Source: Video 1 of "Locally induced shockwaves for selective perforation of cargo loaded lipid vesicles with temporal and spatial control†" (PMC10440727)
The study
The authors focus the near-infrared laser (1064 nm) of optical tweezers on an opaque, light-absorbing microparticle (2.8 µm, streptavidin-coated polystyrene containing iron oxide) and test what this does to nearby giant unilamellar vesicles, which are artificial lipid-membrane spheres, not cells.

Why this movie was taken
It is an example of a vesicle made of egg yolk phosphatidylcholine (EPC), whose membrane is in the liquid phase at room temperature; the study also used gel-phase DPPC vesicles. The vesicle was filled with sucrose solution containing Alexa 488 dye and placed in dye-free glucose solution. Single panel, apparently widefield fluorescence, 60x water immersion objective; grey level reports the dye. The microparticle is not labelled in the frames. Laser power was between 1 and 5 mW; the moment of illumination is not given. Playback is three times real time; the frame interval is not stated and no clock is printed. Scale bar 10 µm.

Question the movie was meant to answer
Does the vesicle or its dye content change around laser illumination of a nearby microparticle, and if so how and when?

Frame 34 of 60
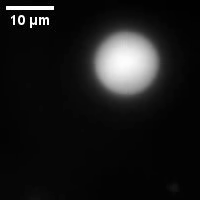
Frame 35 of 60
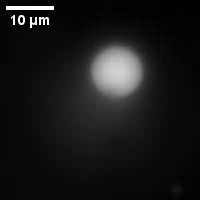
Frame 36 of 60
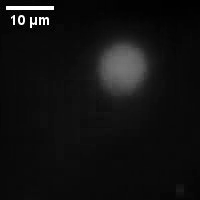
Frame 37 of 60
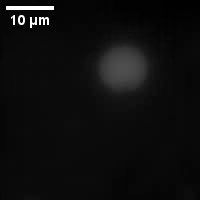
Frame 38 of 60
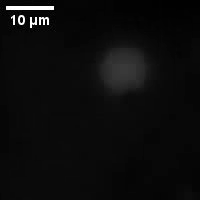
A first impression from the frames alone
Dye release has two phases: one burst of bulk expulsion, then a long leak at nearly fixed size through an opening that does not reseal. Seen: between frames 34 and 35 the vesicle shrinks from about 13.1 to 10.5 µm and ejects a cloud, while its centre dims roughly in line with the shorter dye depth. From frame 36 the diameter stays near 10 µm and the dye falls by about a third per frame, reaching background by about frame 49 according to the earlier notes. Established: pores in fluid phosphatidylcholine membranes usually close under line tension. Inference: two transport modes operate in turn, pressure- or tension-driven outflow and then diffusive exchange. The near-constant fractional loss suggests an opening of steady size, probably held open by heating, bead contact or lodged lipid. The step from frame 35 to 36 loses more, nearly half, so the modes may overlap.

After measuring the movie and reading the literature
Vesicle bursts, shrinks, then leaks its dye
When a nearby bead is hit by a laser, one fluid lipid vesicle spits out almost half its contents at once and shrinks, then loses the rest by a steady leak at nearly fixed size, as the authors themselves report and plot for this same vesicle.

What is not tested comes first. There is one EPC vesicle and one event, no membrane label, no laser-off trial and no outside dye. What keeps the leak open, and whether there is one opening or many, is unknown.

What is seen is clear. For 34 frames the vesicle is stable, drifting 0.1% in brightness. Within one frame it shrinks from about 12.7 to 10.5 um and a cloud appears on its lower-left side. Volume falls to 0.56 and vesicle dye to 0.53 of baseline, while brightness per diameter, a proxy for concentration, stays at 0.96. Light over the whole field changes by 0.6%. The vesicle ejected nearly half its contents without much diluting the rest.

The next frame is mixed: a little more shrinkage and a halving of dye. Then fitted size stays at 9.2-9.8 um through frame 41 while dye falls by 30-36% per frame, fitting one exponential with a time constant near 2.5 frames. Extended backwards, it underestimates frame 35. Bleaching is excluded by the baseline, and defocus by the loss of total light. Slow shrinkage of a few per cent is not excluded, and sizes after frame 42 are unreliable.

In 2 of 2 DPPC vesicles, measured the same way by half-maximum edge, dye is lost without shrinkage. One of them also loses dye fastest at the start, so a steep first step alone does not mark a burst; shrinkage and a conserved field total do.

So two successive transport modes are supported in this vesicle. That the original opening 'does not reseal' is not: full closure with leakage through other defects would look the same.

The source paper already tells this story. It says EPC vesicles consistently burst and shrink (mean radius ratio 0.89), fits the exponential after the burst, and in Fig. 1d plots this event, labels the burst and blames it for the early deviation. Its model is diffusion through a fixed pore of about 31 nm. The other figures and the supplement add nothing on the EPC burst. Related work shows partial bursting and long-lived small pores after electroporation, and shrinkage to 0.81 with heated enclosed beads.

What is left is quantitative: near-constant concentration in the burst frame, and about 40% loss of visible membrane area by frames 36-37. By calculation only, resistance at the pore mouths would raise a single pore to about 0.4 um, which questions the published pore size rather than the finding. Real, well described, already reported.

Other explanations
1. Defocus explains the dimming: about 3%. Defocus conserves total light, but field total falls 40% in step 35-36 and 93% by frame 44; normalised profiles of frames 36-41 nearly overlap.
2. Photobleaching: below 1%. Flat baseline.
3. Continued shrinkage drives phase 2: about 4%. Dye falls about sevenfold over frames 36-41 while fitted diameter changes by about 3-6%.
4. Many small pores instead of one opening: about 45%. Same exponential; not separable here.
5. Burst pore reseals fully and separate defects leak: not separable from a partly closed single pore. This would contradict the title's 'an opening that does not reseal', which is therefore not shown.
6. Display scaling or compression: may bias ratios, but does not readily give a field total conserved at one step and lost at the next. Grey-level linearity is assumed, not tested.

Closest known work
Nearest: PMC10440727 (source, opened): same event, same two regimes, same persistent-pore model. Left as new: only the dye budget showing that the burst frame conserves concentration.
PMC8188222 (opened, passages): charged vesicles after an electric pulse show partial bursting to smaller vesicles, and macropores that close but leave long-lived pores above 13 nm. Differs: electric pulse, charged lipid, 1-2 minute leaks; neutral vesicles reseal.
PMC13062984 (opened, passages; 2026, later than the source): NIR laser on enclosed magnetic beads; transient fissure of about 67 ms, diameter ratio 0.81 +/- 0.11 (n = 22), calcein to 12%. Differs: beads inside, 1480 nm, fissure reseals.
PMC11481189 (opened, passages): lipid oxidation gives nanopores, quickly resealing micron-sized pores or explosion. Differs: photochemical cause.

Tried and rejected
Threshold integration with a remote background went negative after frame 39; replaced by blurred-sphere fits with local background, checked with edge and half-maximum sizes. Frames 42-45 not used for size. Early fast loss as a burst signature was rejected because DPPC Video 2 shows it without shrinkage. Late DPPC sizes (Video 2 after frame 64, Video 3 after frame 180) drift as the vesicles fade, up in one and down in the other, and were not used.

